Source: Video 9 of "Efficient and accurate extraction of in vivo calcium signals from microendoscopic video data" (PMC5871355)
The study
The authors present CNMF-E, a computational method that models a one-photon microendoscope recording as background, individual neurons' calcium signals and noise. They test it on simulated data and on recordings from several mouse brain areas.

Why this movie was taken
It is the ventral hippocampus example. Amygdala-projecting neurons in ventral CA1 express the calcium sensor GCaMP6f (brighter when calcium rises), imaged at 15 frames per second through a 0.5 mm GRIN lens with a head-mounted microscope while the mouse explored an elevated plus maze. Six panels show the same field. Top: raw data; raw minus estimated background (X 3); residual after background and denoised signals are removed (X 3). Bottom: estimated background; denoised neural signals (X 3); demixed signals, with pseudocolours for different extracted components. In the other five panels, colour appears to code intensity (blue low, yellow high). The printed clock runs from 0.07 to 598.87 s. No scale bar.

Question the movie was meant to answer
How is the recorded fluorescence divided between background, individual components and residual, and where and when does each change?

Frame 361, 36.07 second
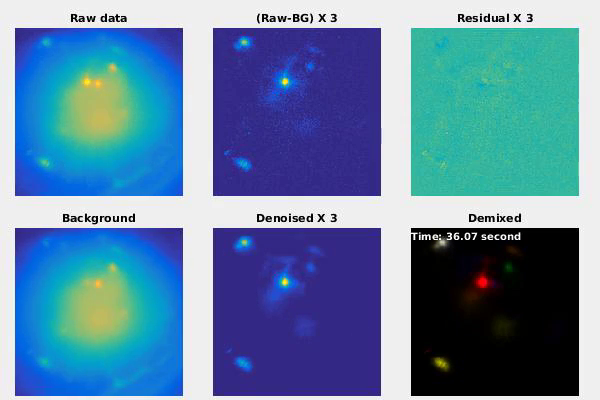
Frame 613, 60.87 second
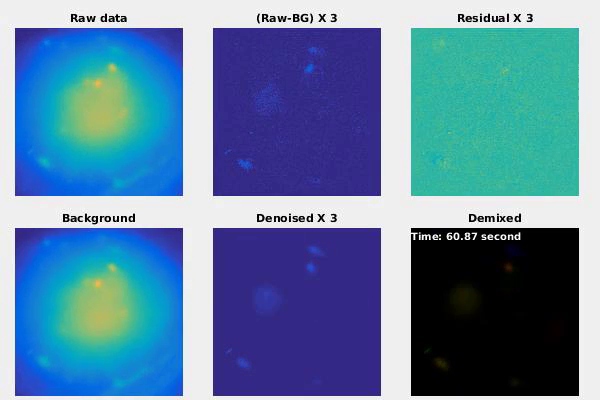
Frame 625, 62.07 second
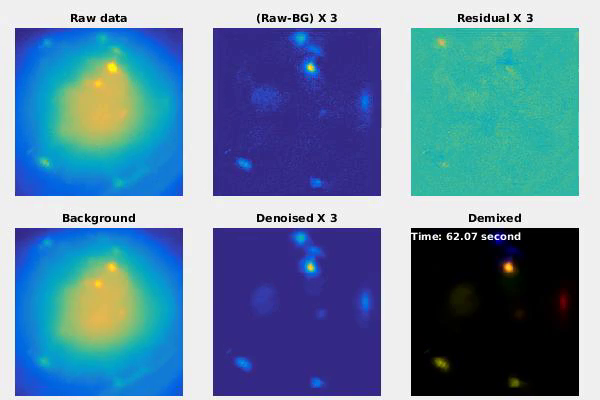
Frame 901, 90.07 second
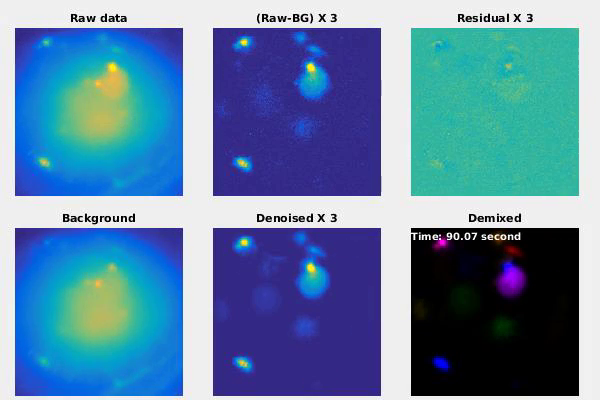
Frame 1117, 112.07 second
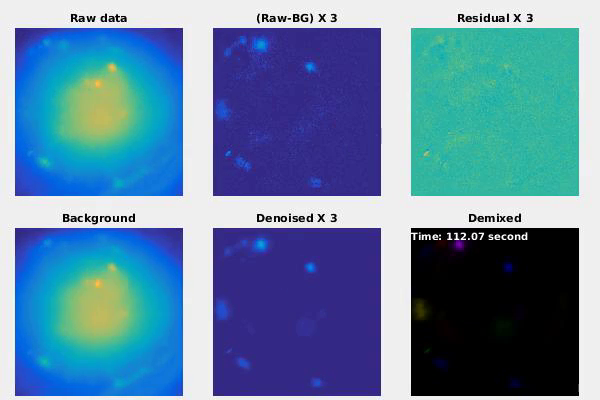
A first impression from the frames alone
Large source whose slow fade looks much the same from surge to surge. Frames and notes: surges near 4, 88, 188, 401, 459 and 598 s differ in strength, yet each halves in about 2-3 s and leaves a tail of roughly 8-17 s. The half-time also appears in raw minus background. Most compact cells here fade sooner. Blur alone enlarges a source but does not slow its decay. Inference: one cell may have strong calcium buffering, slow extrusion, nuclear-filled or very high GCaMP, or a long stereotyped discharge. A tight group of blurred cells, or a non-neuronal cell, is less likely but not excluded. A fixed decay would mean the tail should not be read as continued spiking.

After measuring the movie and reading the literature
A cell body glows long after its branch
In one mouse ventral hippocampus recording, a large blurred cell fades over about ten seconds after each burst, while a thin branch that flashes only with it and points roughly at it fades faster (in 13 to 15 of 17 bursts in the raw pixels), so the long glow may belong to the cell body rather than to lasting activity.

Two things cannot be tested here: whether the decay is truly fixed (this needs 15 Hz data) and why it is slow (this needs refocusing or histology). Everything below concerns one cell.

The large disc does fade slowly and similarly from surge to surge. Its half-time is 1.7-1.9 s, slightly shorter than first written, with a tail lasting 9-14 s. Ten well-sized events vary by about 17%, part of it sampling jitter. Against a strictly fixed decay, one of two regions shows longer half-times for larger events (rho 0.60), largely because of small events; the other does not. The slow decay is in the raw panel too, which matters because the method gives each component its own fixed dynamics.

The contrast with compact cells is weaker than claimed: 11 of 17 other regions fade faster, 2 are equal and 4 are slower, including the compact soma touching the disc. Blur is not the cause, since size and decay are unrelated in three of three recordings.

The most useful evidence is a thin oblique branch missing from the first note. All 16 frames in which it is lit fall at disc onsets, against at most 6 in shifted controls. It points roughly at the disc. In raw pixels it falls faster than the disc in 15 of 17 surges at the next frame, 13 of 17 one frame later, and 7 of 7 bright ones at both. The published traces show it as a 1-2 s spike at 9 of 9 surges read.

One control narrowed the claim. Disc-rim pixels as faint as the branch also lose their tails too quickly in the background-subtracted panel, so the display exaggerates the branch's speed. In raw pixels the branch is still below the rim in 6 and 7 of 7 bright events, but by less, and a residual of about 20% of its peak remains at three frames over all events. Movement does not explain the flashes.

The best reading is one defocused neuron with slow clearance in its body and faster clearance in a branch. This favours, without proving, the reader's view that the tail should not be read as continued spiking. A long burst that stops invading the branch remains possible.

The paper plots both traces (Fig. 8D, components 1 and 24; Video 10) without commenting on the pairing or decay. Slower calcium decay in soma than dendrite is established, most closely in CA3 (PMC13475495) and in a review (PMC6664352). What is new is one probable example in ventral CA1, split into two components.

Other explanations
(a) Long stereotyped discharge or plateau with only the first spikes invading the branch: about 20%. For: CA3 plateau events last about 5.6 s at the soma (PMC13475495), and the amplitude link at one ROI. Against: dendrites there stayed up about 2.4 s; decay here is similar over a roughly two-fold range of peaks. Not excluded: no spikes were recorded.
(b) Several blurred cells with staggered firing: about 5%. Against: uniform decay, map r=0.97. The small drop of tail ratio with radius (0.25 to 0.17 at 5 frames) is for it, but the display floor explains such a drop.
(c) Decay imposed by the fitted autoregressive model: under 5%. Each component is given its own fixed dynamics, but Raw-BG and raw agree.
(d) Defocus itself slows decay: rejected. rho 0.16, p=0.56 over 15 sources; a second large disc falls from 0.110 to 0.015 in one frame at 373 s, though some of its other events are slow, and the floor exaggerates such faint falls.
(e) Branch belongs to another cell or is an optical ghost: about 10%. Against: 16/16 synchrony; a ghost should decay with the disc.
(f) Non-neuronal source: under 5%. Rise within one or two frames; Cre-dependent expression from a retrograde virus.
(g) Display floor creates the fast branch: partly true in Raw-BG, but not sufficient, because raw pixels and printed traces agree.
(h) Movement at surges: not supported; shifts at the 17 onsets were at most 0.2 px, median 0.1 horizontally, as in quiet frames.

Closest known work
Nearest: PMC13475495 (opened). CA3 pyramidal cells, in vivo two-photon, mainly GCaMP8s: somatic transients generally slower than their dendrites, plateau half-width about 5.6 s soma versus 2.4 s dendrite. Same: synchronous onset, slow soma, faster dendrite. Differs: identified cells, CA3, other sensor. What is left as new: one example in a probable single vCA1 amygdala-projecting cell with one-photon imaging, split by the algorithm into two components.
PMC6664352 (opened): review; soma expected to decay slower than proximal dendrite because of larger volume ('a factor of ~150%'); GCaMP6f single-spike decay 142 ms.
PMC2262942 (opened): GCaMP2 slower than calcium itself; no soma-branch comparison in the passages read.
PMC11265795 (opened): aberrant hippocampal calcium waves after synapsin-AAV expression; travelling waves, not one source.
PMC9795003 (abstract only): calcium signals develop faster in dendrites of cultured hippocampal neurons.
PMC6974354 (abstract only): strong soma-tuft coupling in cortical layer 5.
PMC5871355: source paper, opened.

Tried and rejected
Blur as cause: no size/half-time relation in 3 of 3 recordings. Staggered cells: uniform decay map. Model-imposed decay: raw and Raw-BG agree. Disc as uniquely slow: false, 4 of 17 other ROIs are slower. Motion at surges: shifts at most 0.2 px. Display saturation: lower-disc peaks reach about 0.74 of scale. Earlier wording that the branch is 'at the floor' within 2 s in Raw-BG is withdrawn as a time constant, since an equally faint disc rim also fades too fast there. Branch amplitude against disc amplitude is not interpreted: the movie frame at 116 s misses a branch spike that Video 10 prints. An attempt to read disc spike widths from the Video 10 plot failed because of line overlap or colour masking and is not used.

